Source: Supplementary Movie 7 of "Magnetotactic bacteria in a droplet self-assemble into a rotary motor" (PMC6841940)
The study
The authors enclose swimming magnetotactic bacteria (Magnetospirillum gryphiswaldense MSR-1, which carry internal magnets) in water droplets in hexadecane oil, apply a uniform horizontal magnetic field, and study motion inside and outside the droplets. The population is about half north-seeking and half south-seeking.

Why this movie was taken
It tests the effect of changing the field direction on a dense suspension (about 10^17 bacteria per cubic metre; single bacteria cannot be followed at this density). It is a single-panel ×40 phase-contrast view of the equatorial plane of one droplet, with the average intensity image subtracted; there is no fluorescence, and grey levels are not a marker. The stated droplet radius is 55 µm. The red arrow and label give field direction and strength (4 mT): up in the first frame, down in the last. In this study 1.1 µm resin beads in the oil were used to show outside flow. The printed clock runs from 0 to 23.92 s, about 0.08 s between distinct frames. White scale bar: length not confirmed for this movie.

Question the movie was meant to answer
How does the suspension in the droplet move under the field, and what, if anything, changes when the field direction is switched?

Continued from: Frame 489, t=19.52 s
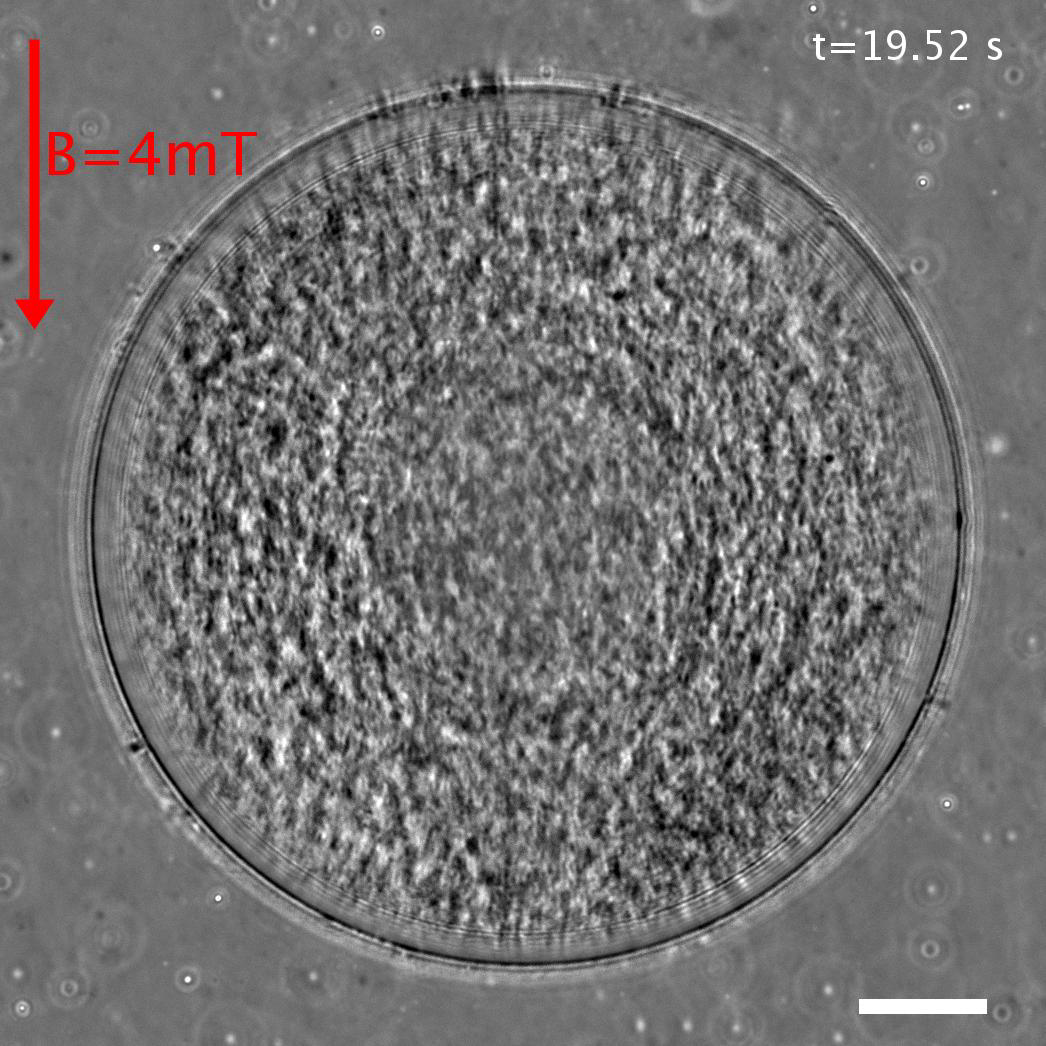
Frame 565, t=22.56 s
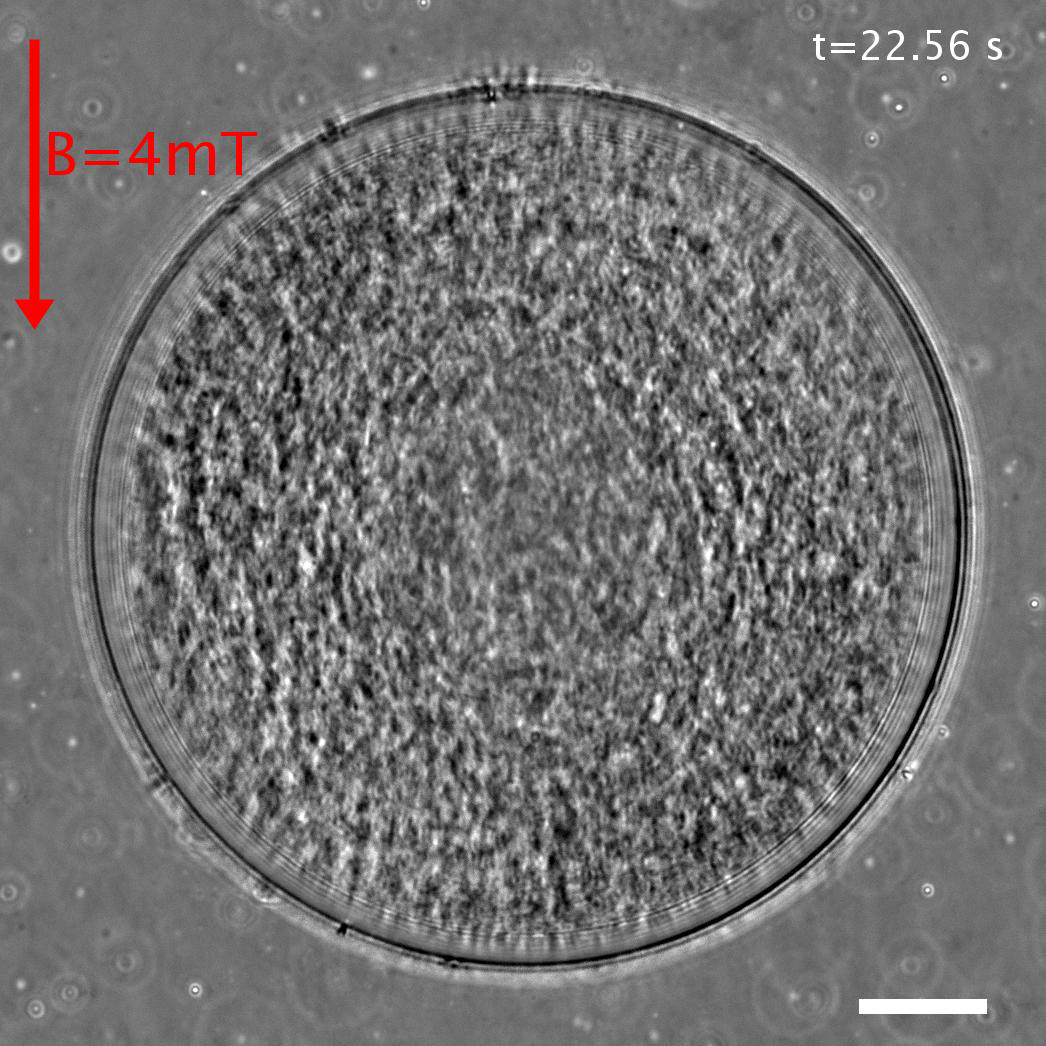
The suspension maintains its counterclockwise vortex at about 9–10 µm/s, and the skewed straining flow in the oil grows no weaker. Upper-left and lower-right quadrants stay slightly darker. Vortex, cell arrangement and oil flow thus persist together in a second steady state, as they did under the upward field with the opposite handedness. The outer grain remains along the field, so the magnetosome chains still hold against the turning fluid, while grain in the core stays tipped a few degrees to the left.

Beads beyond the upper right move up and inward by 8–11 µm next to the droplet (3–4 µm/s) and only about 4 µm or less farther out. That fall-off shows the droplet driving the motion, rather than a drift of the whole oil. Upper-left matches move up and right by about 4–5 µm, and lower-left ones sink.

A particle on the lower-right interface stays almost in place, suggesting a stagnation point displaced below the midline. A straining axis tilted toward the upper right predicts this, helped by a weak counterclockwise circling of the oil that is by now detectable, though below 1 µm/s.

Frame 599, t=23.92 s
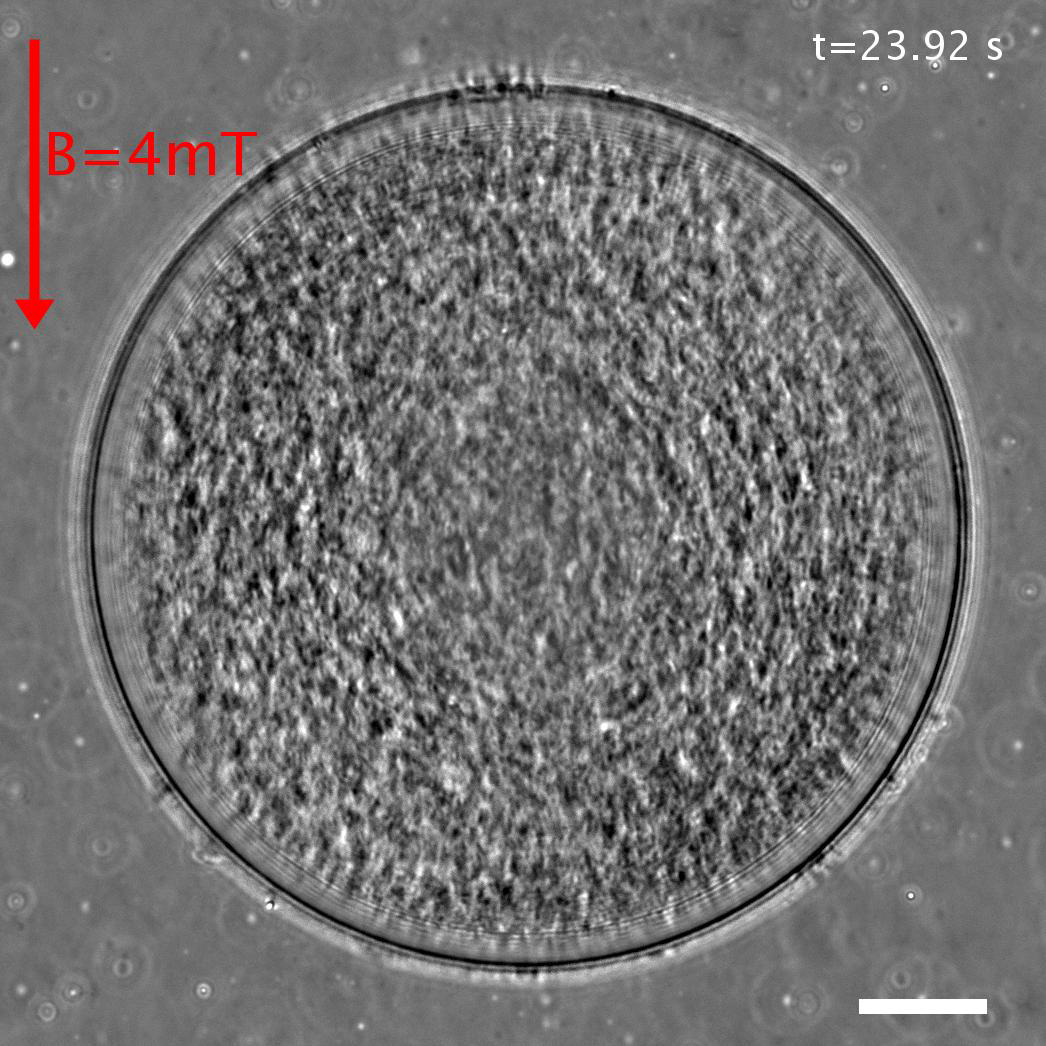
The suspension stays in its counterclockwise driven state to the end of the record, texture still circulating at about 9 µm/s midway to the interface with the grain held along the field. Darker upper-left and lower-right quadrants persist, so the cells' mirrored arrangement has not relaxed.

The droplet also keeps straining the oil along its skewed axis. Beads beyond the upper right move up and inward by 3–6 µm, fastest near the droplet (about 3–4 µm/s), and those on the right flank rise by about 2–5 µm, while lower-right and lower-left matches move inward by only about 1–2 µm. A strain tilted toward the upper right plus weak counterclockwise circling fits this unevenness.

Overall, reversing the field reversed the vortex: clockwise under the upward field, stopped at zero field, briefly clockwise again as the cells changed ends, then counterclockwise from about 11 s and at full speed by about 16 s. Alignment recovered in under a second, so the slow step was redistribution of the cells. The straining flow kept its inward-at-the-sides form under either polarity, but its tilt switched from upper left to upper right.

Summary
About 70,000 magnetotactic bacteria stir the droplet and the oil around it. Magnetosome chains align the cells with the field, and north- and south-seekers swim oppositely until the interface stops them. From 0 to 7.5 s, under the upward field, the suspension turns as one steady clockwise vortex at about 9–10 µm/s midway to the interface (taking the stated radius as the scale), with grain along the field and darker upper-right and lower-left quadrants. Beads in the oil are drawn in at the sides and expelled near the poles, along an axis leaning about 20° to the upper left. At zero field (about 7.5–8.9 s) vortex, alignment and oil flow collapse within half a second. Under the downward field, alignment returns in under a second and clockwise motion resumes at 5–6 µm/s, then dies by about 11 s. A counterclockwise vortex grows in its place, reaching 9–10 µm/s by about 16 s and lasting to 23.92 s. The quadrants fade, cross over near 12.7 s and return with opposite sign, and the oil's straining axis swings to about 30° toward the upper right.

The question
Answered. Under the field, the dense suspension forms a single steady vortex that also strains the oil. Reversing the field reverses the vortex, clockwise to counterclockwise at equal speed, as direct motion of the cell texture shows. The reversal is not immediate: alignment takes under a second, but the new vortex takes some 7 s, passing through a clockwise transient. That delay suggests the sense is set by where north- and south-seekers accumulate, not by field direction alone. Zero field stops the flow, so swimming without magnetic alignment is not enough. In the oil, the straining keeps its form under either polarity, while its tilt mirror-reverses. Which cells sit where is inferred, since the two groups are not labelled.

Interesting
1. The old sense returns for about 2 s before the reversal. Probably north-seekers displaced to the upper right swim down the right side, and south-seekers up the left, and their landing places then select the new sense. The transient is clear, its cause a guess. Fluorescent north- and south-seekers, and a longer zero-field pause that lets cells mix before the field returns, would test it: mixing should make the new sense random.

2. The internal rotation, near 10 µm/s, barely reaches the oil, where net circling is close to zero before the switch and well under 1 µm/s after. The oil instead receives a straining flow tilted one way or the other with the vortex. I am confident of the tilt switch and less so of the small rotation. Perhaps the interface is nearly immobile. Varying the surfactant, with bead tracking in several planes, would test this.

3. The finer core and the arcs around it persist almost unchanged through zero field and reversal, when the vortex stops, so they are not evidence of shear and may partly reflect optical depth through the sphere. The core grain does change its lean, from about 1° right to 4° left of the field, as reversed shear would predict. The shift is small. Confocal imaging of sparsely labelled cells would measure it properly.

